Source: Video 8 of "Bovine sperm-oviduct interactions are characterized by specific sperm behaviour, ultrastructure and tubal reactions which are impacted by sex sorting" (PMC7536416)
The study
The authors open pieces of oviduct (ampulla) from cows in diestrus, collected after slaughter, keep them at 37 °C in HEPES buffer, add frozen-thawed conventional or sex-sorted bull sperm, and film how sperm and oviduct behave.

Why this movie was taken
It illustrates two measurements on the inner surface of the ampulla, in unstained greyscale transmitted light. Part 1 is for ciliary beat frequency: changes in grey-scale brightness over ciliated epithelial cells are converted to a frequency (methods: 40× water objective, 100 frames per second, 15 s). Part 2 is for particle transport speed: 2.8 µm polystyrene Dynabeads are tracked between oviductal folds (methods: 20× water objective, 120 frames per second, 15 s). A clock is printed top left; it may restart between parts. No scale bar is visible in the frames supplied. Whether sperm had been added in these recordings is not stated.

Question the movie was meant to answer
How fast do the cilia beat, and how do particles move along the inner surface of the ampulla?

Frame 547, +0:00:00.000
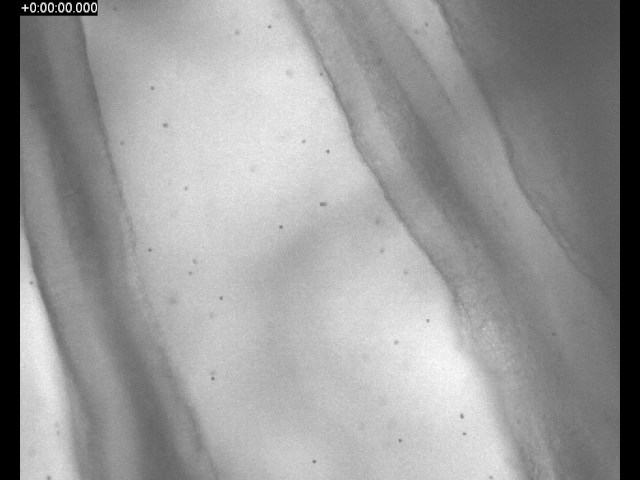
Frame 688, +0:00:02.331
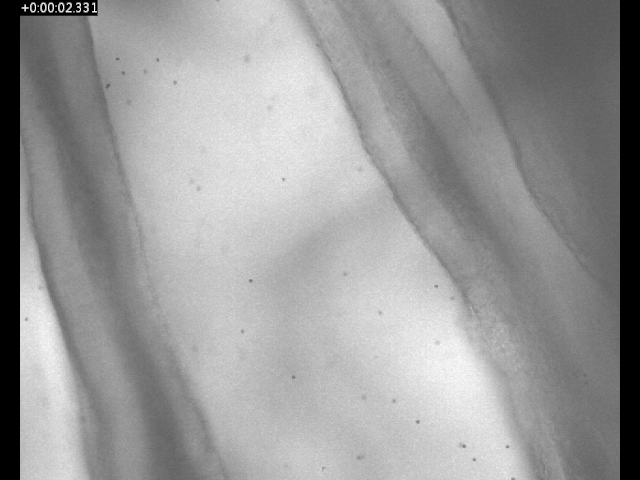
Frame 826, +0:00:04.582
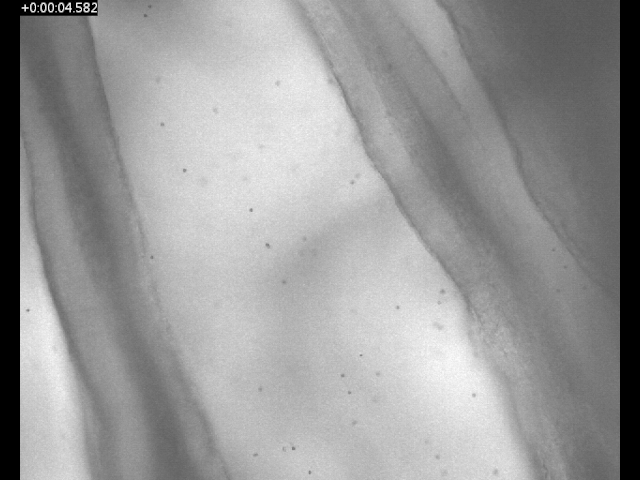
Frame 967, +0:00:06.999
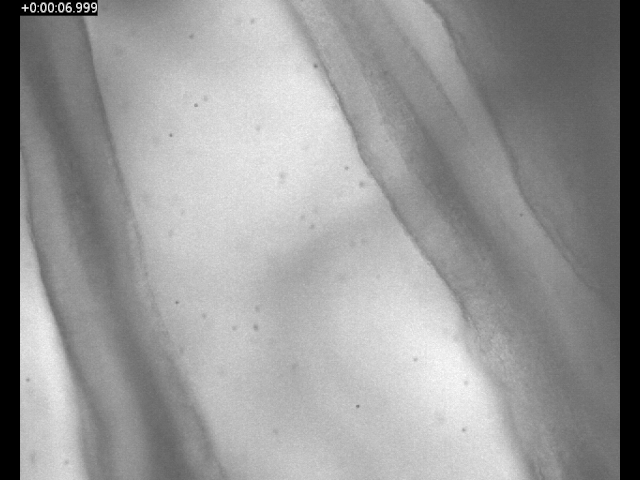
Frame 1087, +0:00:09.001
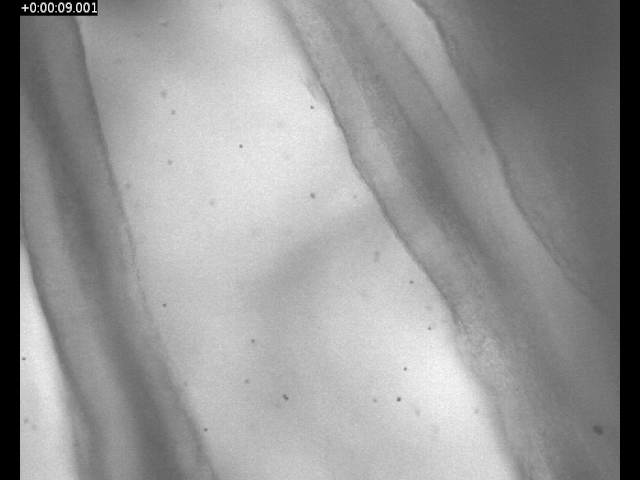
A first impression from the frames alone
Flow is fastest beside the epithelium and slowest in mid-channel. Seen: passive beads beside the right and left folds move at about 0.36-0.39 of the field height per second. Mid-channel beads move at 0.30, and this difference persists for 9 s. Even close neighbours shear past each other: of two particles at frame 621, the one nearer the right fold covers clearly more distance by frame 652. Known: pressure-driven flow between passive walls is slowest at the walls, whereas a ciliated surface acts as a moving wall. Inference: each fold is a surface pump, so a single mean particle speed would depend on where and how deep beads are tracked. Sperm near the wall would meet a faster current than sperm in mid-lumen.

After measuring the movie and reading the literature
Fluid runs fastest along the oviduct's ciliated folds
In the one filmed groove between two folds of cow oviduct, tracer beads move faster beside the walls than in the middle, as expected if the ciliated walls drive the flow, although the cilia were never stopped to prove it.

The cause of this flow was not tested: cilia were never stopped, no inert replica exists, depth is known only as unsigned blur, and 12 distinct images per second cannot show ciliary beating. What follows is one recording of one tissue.

The inner surface of the cow's ampulla is thrown into ciliated folds, and the movie shows beads drifting along the groove between two of them. The first reader saw beads beside the folds outpacing those in the middle. That is correct. Among 316 tracked beads, mean speed falls from 0.365 field heights per second at the left fold to 0.264 in the middle and rises to 0.372 at the right. Beside the right fold 77 of 77 upper, middle and lower entries exceeded the mid-channel median for their third of the field; beside the left fold 31 of 33 did (a bead can count in more than one third). The left excess shrinks to about 5% in the lower field. The pattern holds through the 9 s and for sharp beads alone, appears without tracking, and survives a synthetic-bead check, 58 of 60 recovered. Both neighbouring grooves show the same trend.

Some measurements narrow the claim. The fastest layer can lie 12-20 pixels off the visible edge. At frame 621 the bead nearest the right fold was slower than its neighbour, so that example is not confirmed.

The simplest reading is that cilia drag the fluid as a moving wall; still walls would give slow margins. I hold this at about 85%, as inference.

The middle also slows along the groove: 22 of 22 mid-channel beads crossing the field lost speed, to a median 0.61 of their start. Margin beads lost less, but did lose it: right 5 of 5 (0.87), left 6 of 8 (0.95). In-plane flux falls from 88.6 to 55.2 although the groove narrows. Fluid may leave the focal plane, or flow may differ with depth; no focus trend along tracks supports vertical bead motion, so this stays open.

The source paper plots one pooled speed per condition; in the text passages read, Figs 1 and 4 and the supplementary legends, speed is not resolved by position. Falling bead speed with distance from cilia is already measured and modelled for airway cells (PMC5510807). What remains is a new setting for a known effect. Because individual beads here span 0.144-0.445, sampling position could matter for mean transport speeds. Effects on sperm were not tested.

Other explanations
1) Depth sorting of beads in a vertically sheared flow. Against: same profile in sharp-only and blurred-only beads, focus coefficient near zero. Not excluded, because defocus is unsigned and coarse. About 9%.

2) Residual bulk flow after mixing (buffer mixed, then left 1 min). Against: passive walls would give slow edges, and the profile is steady for 9 s. As main cause about 4%; as a contributor, or as counter-pressure slowing the middle, plausible and untested.

3) Tracking or selection bias. Against: synthetic recovery 58 of 60 and agreement of ensemble correlation. About 2%.

4) Counter-current in mid-channel in this plane. A reversed peak in the pair histogram mapped mainly to fold-edge flicker and some chance bead pairs; only one 8-frame reversed track, on the fold. Not supported.

5) For the mid-channel slowing only: out-of-focus tissue below, a change of channel depth, or fluid leaving the plane. None tested. No focus trend was found along 47 mid-channel tracks (median slope -0.005 px per image, 43% positive), which gives no support to vertical motion of the beads.

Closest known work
Nearest: PMC5510807 (opened, passages read). Micro-bead speed beside ciliated edges of human nasal cells in water falls roughly parabolically with distance from the cilia (195 beads), modelled as a moving wall. Same: principle, method, sign of the gradient. Different: airway edge with stagnant far fluid. What is left as new: the profile in a bovine ampulla groove with two facing folds, and the slowing of the middle along the groove, from one recording.

PMC5510810 (not opened; abstract opening): the companion moving-wall model.

PMC6659645 (opened, passages read): same laboratory, bovine ampulla, beads between folds; mean PTS and its coefficient of variation, no position dependence found in the passages read.

PMC4832340 (opened, passages read): same bead assay with LPS; no position dependence found in the passages read.

PMC8282070 (opened, passages read): bovine sperm-migration model with compartment-wise flow; no ciliary near-wall profile found.

PMC13128679 (opened, passages read): mouse oocyte transport; no lateral bead-speed profile found.

PMC7017332 (not opened; abstract opening): cilia-driven flow along brain ventricle walls.

The laboratory's 2009 cow videomicroscopy paper is a lead from memory, not retrieved, so prior description in oviduct is not excluded.

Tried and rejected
Frame timing and drift as cause. Focus as sole explanation. Tracker bias. Mid-channel counter-current. Focus change along mid-channel tracks as a sign of vertical flow: none found. My earlier statement that the margins keep their pace: rejected, since right-margin beads slowed in 5 of 5 and left in 6 of 8. The frame-621 neighbour pair as an example: not confirmed. Replication in three other movies: no tracer beads seen in the frames viewed.

